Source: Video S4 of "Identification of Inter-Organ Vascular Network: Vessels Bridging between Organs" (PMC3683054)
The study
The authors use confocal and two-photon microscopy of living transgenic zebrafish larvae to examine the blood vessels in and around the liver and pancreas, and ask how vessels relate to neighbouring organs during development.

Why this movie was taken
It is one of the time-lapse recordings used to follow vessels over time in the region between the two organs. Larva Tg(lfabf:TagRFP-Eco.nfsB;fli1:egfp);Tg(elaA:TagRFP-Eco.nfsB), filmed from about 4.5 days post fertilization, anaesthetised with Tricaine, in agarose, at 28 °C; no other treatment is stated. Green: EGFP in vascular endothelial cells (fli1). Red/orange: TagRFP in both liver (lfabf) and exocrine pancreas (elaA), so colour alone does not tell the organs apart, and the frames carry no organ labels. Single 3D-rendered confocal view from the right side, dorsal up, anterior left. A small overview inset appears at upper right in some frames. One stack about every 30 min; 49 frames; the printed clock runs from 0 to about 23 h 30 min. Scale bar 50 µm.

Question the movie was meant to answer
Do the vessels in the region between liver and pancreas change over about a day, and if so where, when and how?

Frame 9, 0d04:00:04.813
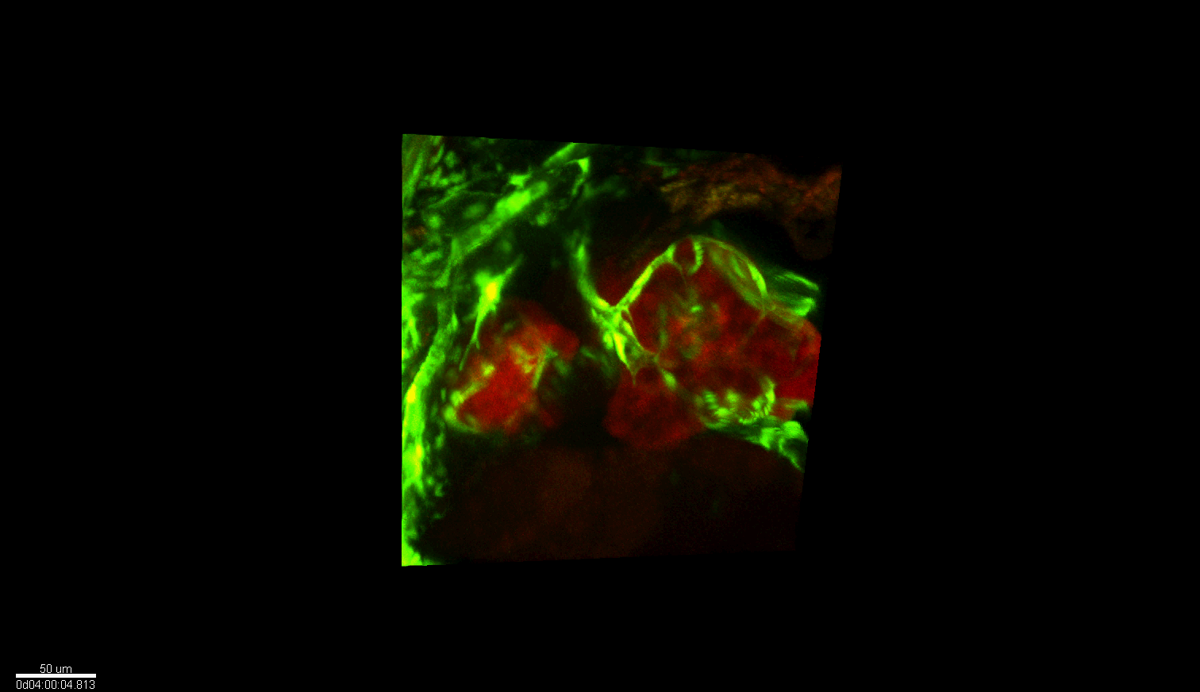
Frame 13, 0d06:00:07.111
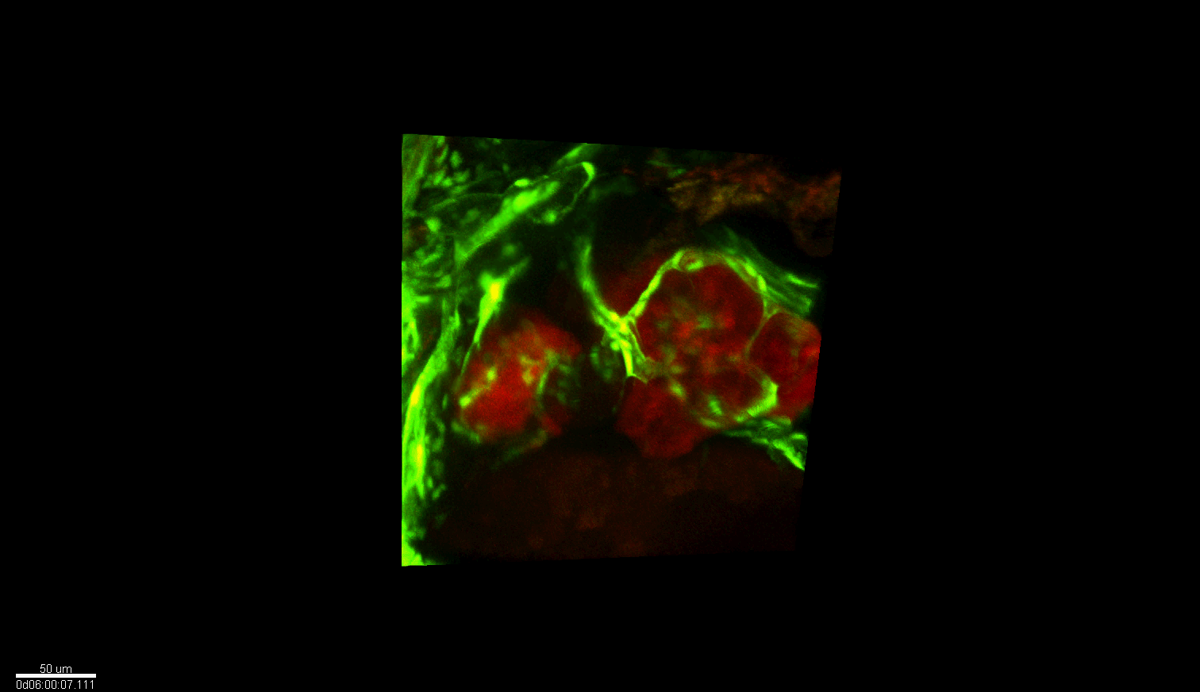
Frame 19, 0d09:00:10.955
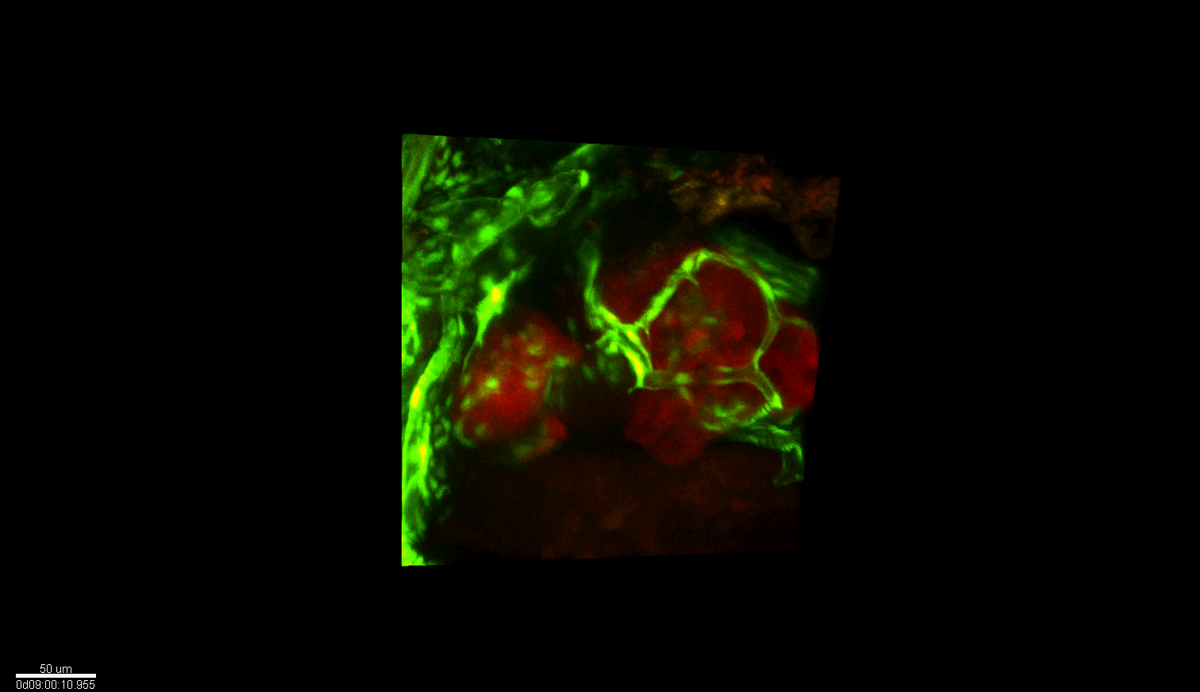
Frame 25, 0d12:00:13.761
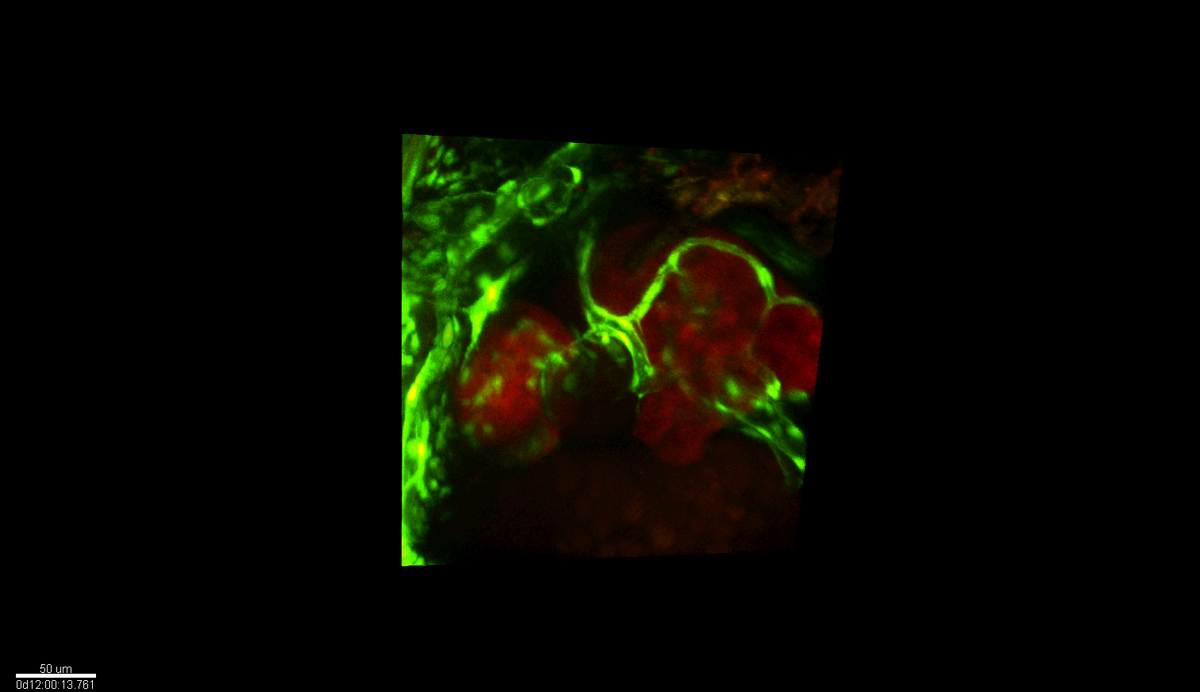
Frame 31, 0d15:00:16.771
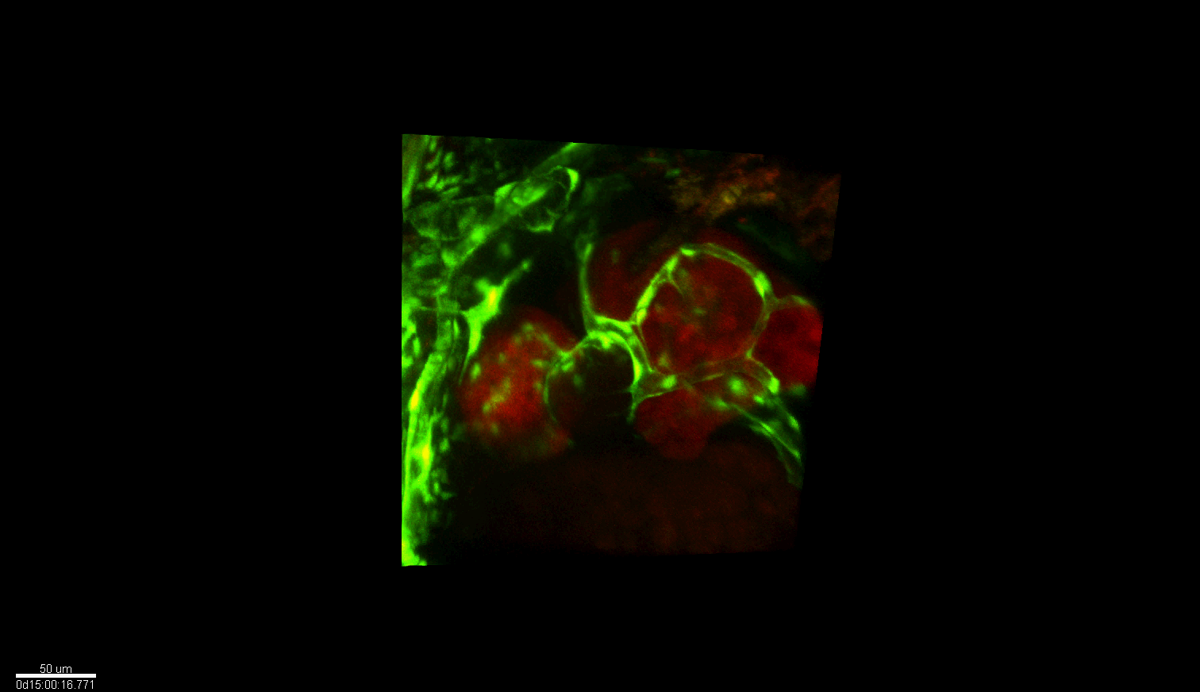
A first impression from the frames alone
The bridge may assemble by separate fli1-positive cells joining on the body's surface, rather than by one sprout. In the frames, separate EGFP patches gather next to the junction (frames 14 to 18) and in a second group along the liver's facing edge (frames 18 to 22) before a continuous strand is seen. By frames 27 to 31 both groups have become one smooth curve around the dark body. Inference: cells already seeded on the surface may link up, as in local coalescence, with the junction adding only part of the bridge. The notes favour extension from the junction. The alternative is one continuous thin sheet or strand that is only partly inside the imaged depth.

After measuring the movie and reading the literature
Vessel bridge more likely sprouted than pieced together
In the one larva filmed, faint green patches lie between liver and pancreas before a vessel crosses the gap, but similar patches remain after it is complete and its shape suggests a sprout from the pancreas side, although the images are too far apart in time to watch it grow across.

The tests that would settle this come first: depth, images every few minutes, and a label for cell origin. None can be run on this rendered movie. The one direction test I could run was unclear. What follows rests on one bridge in one larva.

The patches are real. Soft green spots lie below the pancreas-side junction and along the liver edge in 13 of 13 frames from 12 to 24, with none in an empty area. But they do not first gather at frame 14; spots are visible in the first few frames. Most are joined by haze rather than cleanly separate. Patches still lie inside the finished outline in 18 of 18 frames from 31 to 48, and a line drawn through them stays broken while the bridge is continuous. So the patch population as a whole did not turn into the bridge.

The strand appears as a tapered spur on the junction at frame 19, a thin line at 20, a patchy line at 21-22 and a lasting one from 23. It meets a liver-edge node whose rod was present from frame 1. The same junction throws out fine projections at 10-18 that are gone by 19, and others from 29 that form the lower rim. Zebrafish brain tip cells likewise extend and retract before connecting.

Several results go against a simple sprout. The route does not fill steadily from the junction: it lights up in one half-hour step, breaks, and refills. Mid-route signal is present at 17-18 and 21-22, including an oval patch on the route. Junction-side patches then fall to 0-2 per frame in frames 25-40. A two-source bridge, with one intermediate cell or a liver-side reach, is therefore quite possible, about 20%; assembly from many cells is about 10%.

The paper already says this vessel, V3LP, sprouts from a pancreas-side artery branch into the liver, and Fig 5B marks spur and link at 11 and 12.5 h, matching frames 23 and 26. In another larva Fig 4 shows V3LP tapering towards the liver. Figs 1, 2 and 5C and Video S1 show other vessels in this gap, dotted in single slices; I infer, without depth here, that many patches are these.

Seen: patches before and after, tapered spur, thin line, continuity. Untested: which cells built the strand, what the patches are, and why it forms. No other movie shows this vessel forming. Coalescence has been shown for heart lymphatics using z-stacks and lineage tracing, evidence absent here. The coalescence reading is not supported, though not excluded, and the main event is published.

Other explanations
1. Local coalescence of several pre-seeded cells into the bridge (about 10%). For: mid-route patches at 17-18 and 21-22; junction-side patches fall to 0-2 afterwards. Against: parallel line through the patches never becomes continuous in frames 23-31; patches persist in 18 of 18 late frames; most peaks are hazy and joined.
2. Two-source bridge: junction sprout joined to a liver-edge projection or one intermediate cell (about 20%). For: oval patch near (578,346) at 21-22 lies on the route; bright liver node; one-step filling. Against: a clear taper is seen only on the junction side; this is not decisive.
3. A thin strand or sheet already there, revealed by movement or growth of the body (about 10%). For: route minimum never reaches background (13-25 against 8-11 at frames 8-19); sudden filling at 20. Against: the line then brightens about twofold by 29 while overall green falls.
(1-3 and the sprout total 100%.)
Separate question, what the patches are: mostly V2/V4 vessels about 55%; fli1+ wandering or blood-lineage cells about 20%; out-of-focus liver or junction endothelium or motion-chopped vessels about 25%. For wandering cells: unattached slender elements above the gap change position at 18-23.
Pure noise is excluded: empty box 0 in 13 of 13 frames.

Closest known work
Nearest: PMC3683054 (opened), the source: same movie, states sprouting from the pancreas side. Left over: the patches, the one-step filling of the route, and the retracting projections; none amounts to a new mechanism.
PMC12702683 (passages opened): zebrafish brain tip cells extend and retract several protrusions before going directly to a target. Same: extension, retraction, then connection. Differs: brain, tracked nuclei.
PMC6881115 (passages opened): isolated lymphatic cells coalesce on the adult zebrafish heart. Same: kind of mechanism proposed. Differs: lymphatic, adult, isolation shown in z-stacks and origin by lineage tracing.
PMC4689221 (passages opened): vein-derived angioblasts give gut, liver and pancreas vessels; the passages read do not cover this bridge.
PMC8977097 (search abstract only): vessel joining in zebrafish trunk.

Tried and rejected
Directional filling test: no steady advance, so growth across the gap is not claimed as seen. Frame-to-frame patch matching: 0.55-0.81 at one-frame lag, but the empty box also reached 0.63 late, so identity of single cells over time is not claimed. Fixed-box patch counts late in the movie were replaced, because the bright ring moves into the boxes; the interior count is used instead. Spur position depended on threshold, so no speed is given. Widest-path score was affected by haze and by the shifting node. Motion chopping of vessels into dots cannot be tested without raw stacks.
Correction to my first version: junction-side counts in frames 25-40 are 0-2, and the sprout probability is lowered from 75% to 60%.

